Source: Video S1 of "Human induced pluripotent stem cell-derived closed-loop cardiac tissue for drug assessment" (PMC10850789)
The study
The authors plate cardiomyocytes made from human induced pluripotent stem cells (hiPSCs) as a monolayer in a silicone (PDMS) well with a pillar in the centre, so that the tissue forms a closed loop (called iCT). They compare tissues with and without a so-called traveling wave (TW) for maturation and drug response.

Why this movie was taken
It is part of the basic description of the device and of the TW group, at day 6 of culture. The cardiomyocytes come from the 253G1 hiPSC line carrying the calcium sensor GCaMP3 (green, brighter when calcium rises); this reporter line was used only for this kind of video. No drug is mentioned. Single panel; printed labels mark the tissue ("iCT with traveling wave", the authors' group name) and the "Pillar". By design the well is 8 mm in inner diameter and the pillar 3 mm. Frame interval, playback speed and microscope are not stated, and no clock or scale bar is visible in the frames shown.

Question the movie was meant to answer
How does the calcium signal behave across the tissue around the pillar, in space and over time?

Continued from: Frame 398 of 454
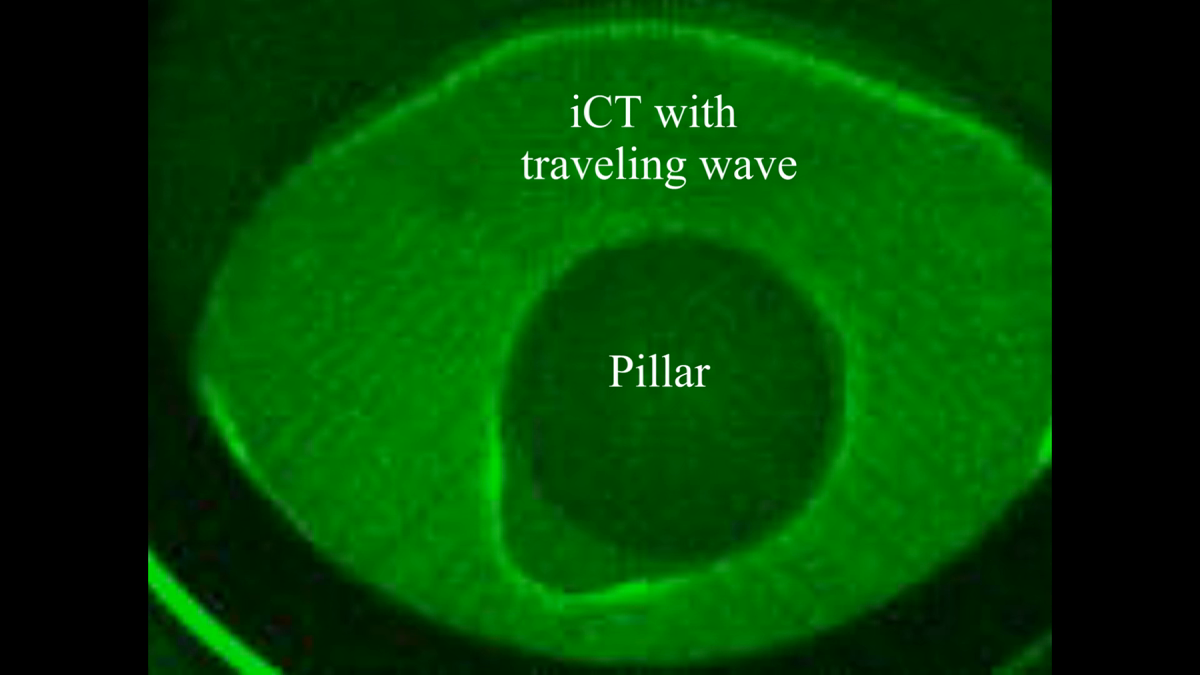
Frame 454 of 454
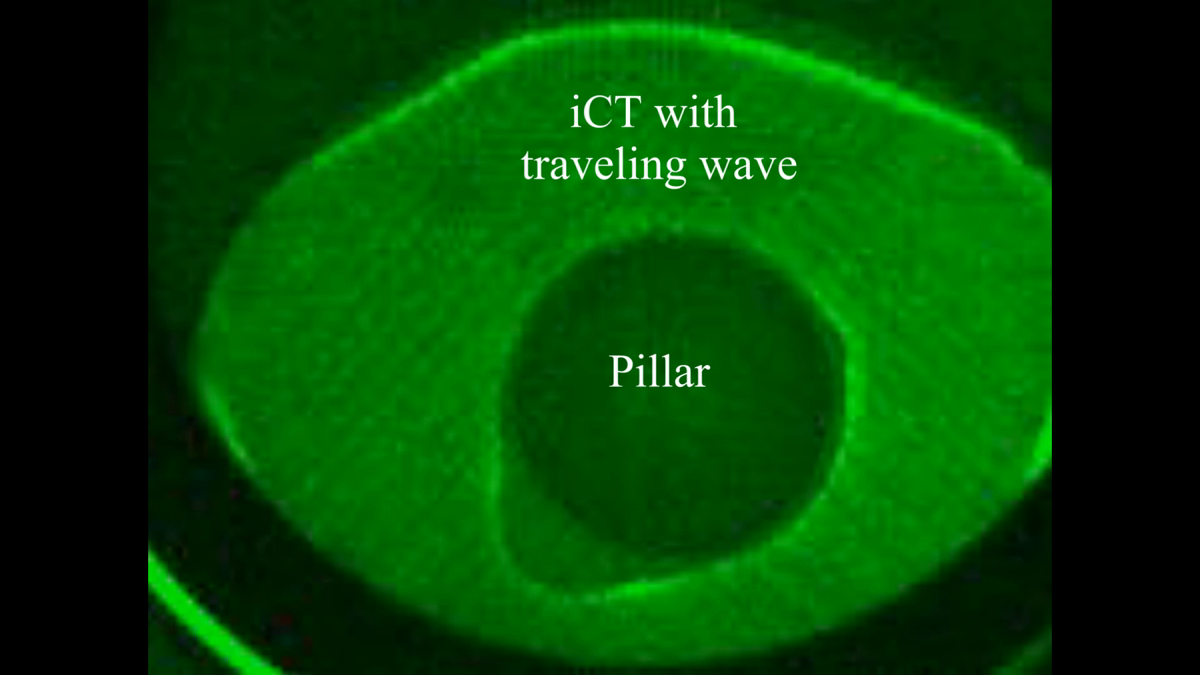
The calcium wave is still circulating clockwise as the film ends, and now lies across the far tissue and the side running out of view. GCaMP3 signal is high there and has fallen in the broad tissue beside the lifted edge. The current frame falls about two-thirds of a turn later in the cycle than the last. That matches 56 frames at about 12 per turn, so the period again shows no drift.

In the broad sector, signal climbs over about five frames and declines over about seven. Such asymmetry fits calcium release being quicker than clearance by SERCA and the sodium-calcium exchanger, although GCaMP3's own slow decay probably adds to it. The tissue near the pillar again brightens before the outer margin. The far outer margin brightens as the wave passes but keeps its outline, so contraction, although expected after each calcium rise, is not visibly reported there.

Across the film, calcium rotates around the pillar as a single wave, most likely by sustained re-entry; how it started is not shown.

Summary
The cardiomyocytes form an electrically connected ring around an inexcitable pillar. Depolarisation probably passes through gap junctions, and each newly excited patch releases calcium, reported by GCaMP3. Signal first rises on the side running out of view (frames 1-4), then in the narrow strip (frame 7), the broad tissue beside the lifted edge (frame 10) and toward the far side (frame 13). The first circuit is complete by about frame 18, and clockwise circuits continue through frame 454. A single wave circulates: timing advances by exactly one period per turn round the pillar. There are about 37 evenly spaced beats, 12.1 frames per turn, with no pause or drift. Each sector dims before it rises again, so cells clear calcium between passages, probably through SERCA and sodium-calcium exchange. Contraction is expected but not resolved: where the margins can be followed best, they shift by less than about 5 µm per beat (taking the pillar as 3 mm). The tissue shows no progressive tearing or detachment. Neither the wave's start nor its end was recorded.

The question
The movie answers the spatial and temporal question clearly. Calcium rises sector by sector, clockwise around the pillar, rather than everywhere at once. Frames 4-13 show the early sequence, frames 14-18 the first return, and frames 314 and 454 show opposite sides of the ring bright at different phases. The rhythm is steady throughout. Sustained re-entry is the best explanation: the band beside the pillar is visible all the way round and timing has no jump in it. On the side that is partly out of view, tissue near the pillar leads, which argues against a hidden pacemaker at the periphery. Calcium is still not voltage, so conduction and block are inferred. Absolute rate and conduction velocity cannot be obtained without the frame interval. If this film was taken and shown at 30 frames per second, as the recordings of earlier 3D rings from this cell line were taken, a turn would be about 2.5 Hz, close to the 2.4 Hz reported there for rings with one or two waves counted separately from the faster two-wave group (PMC7070090); this is a guess.

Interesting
First, tissue near the pillar peaks before the outer margin, by about one frame in the broad sector and slightly less on the side running out of view. The front probably lags outward because peripheral paths are longer. Confidence is good that the lag is real, since it grows steadily through the interior and repeats throughout the film; voltage mapping across different pillar sizes would test the cause.

Second, the signal stays above half its height for about half of each turn, so high calcium spans about half the loop. Cells may have little diastolic time, possibly with raised resting calcium. Confidence in the cause is low because GCaMP3 is slow and uncalibrated; a faster ratiometric indicator, with voltage imaging and premature stimuli to measure the excitable gap, would help.

Third, the free margins pulse more strongly than the sheet just inside them, most of all the outer patch on the side running out of view. Thicker tissue standing out over a constant background could explain most of this; larger transients or, at the cropped patch, movement could add. The difference is clear but its cause is uncertain; confocal sections and a calcium-insensitive reference fluorophore, with and without blebbistatin, could separate these.

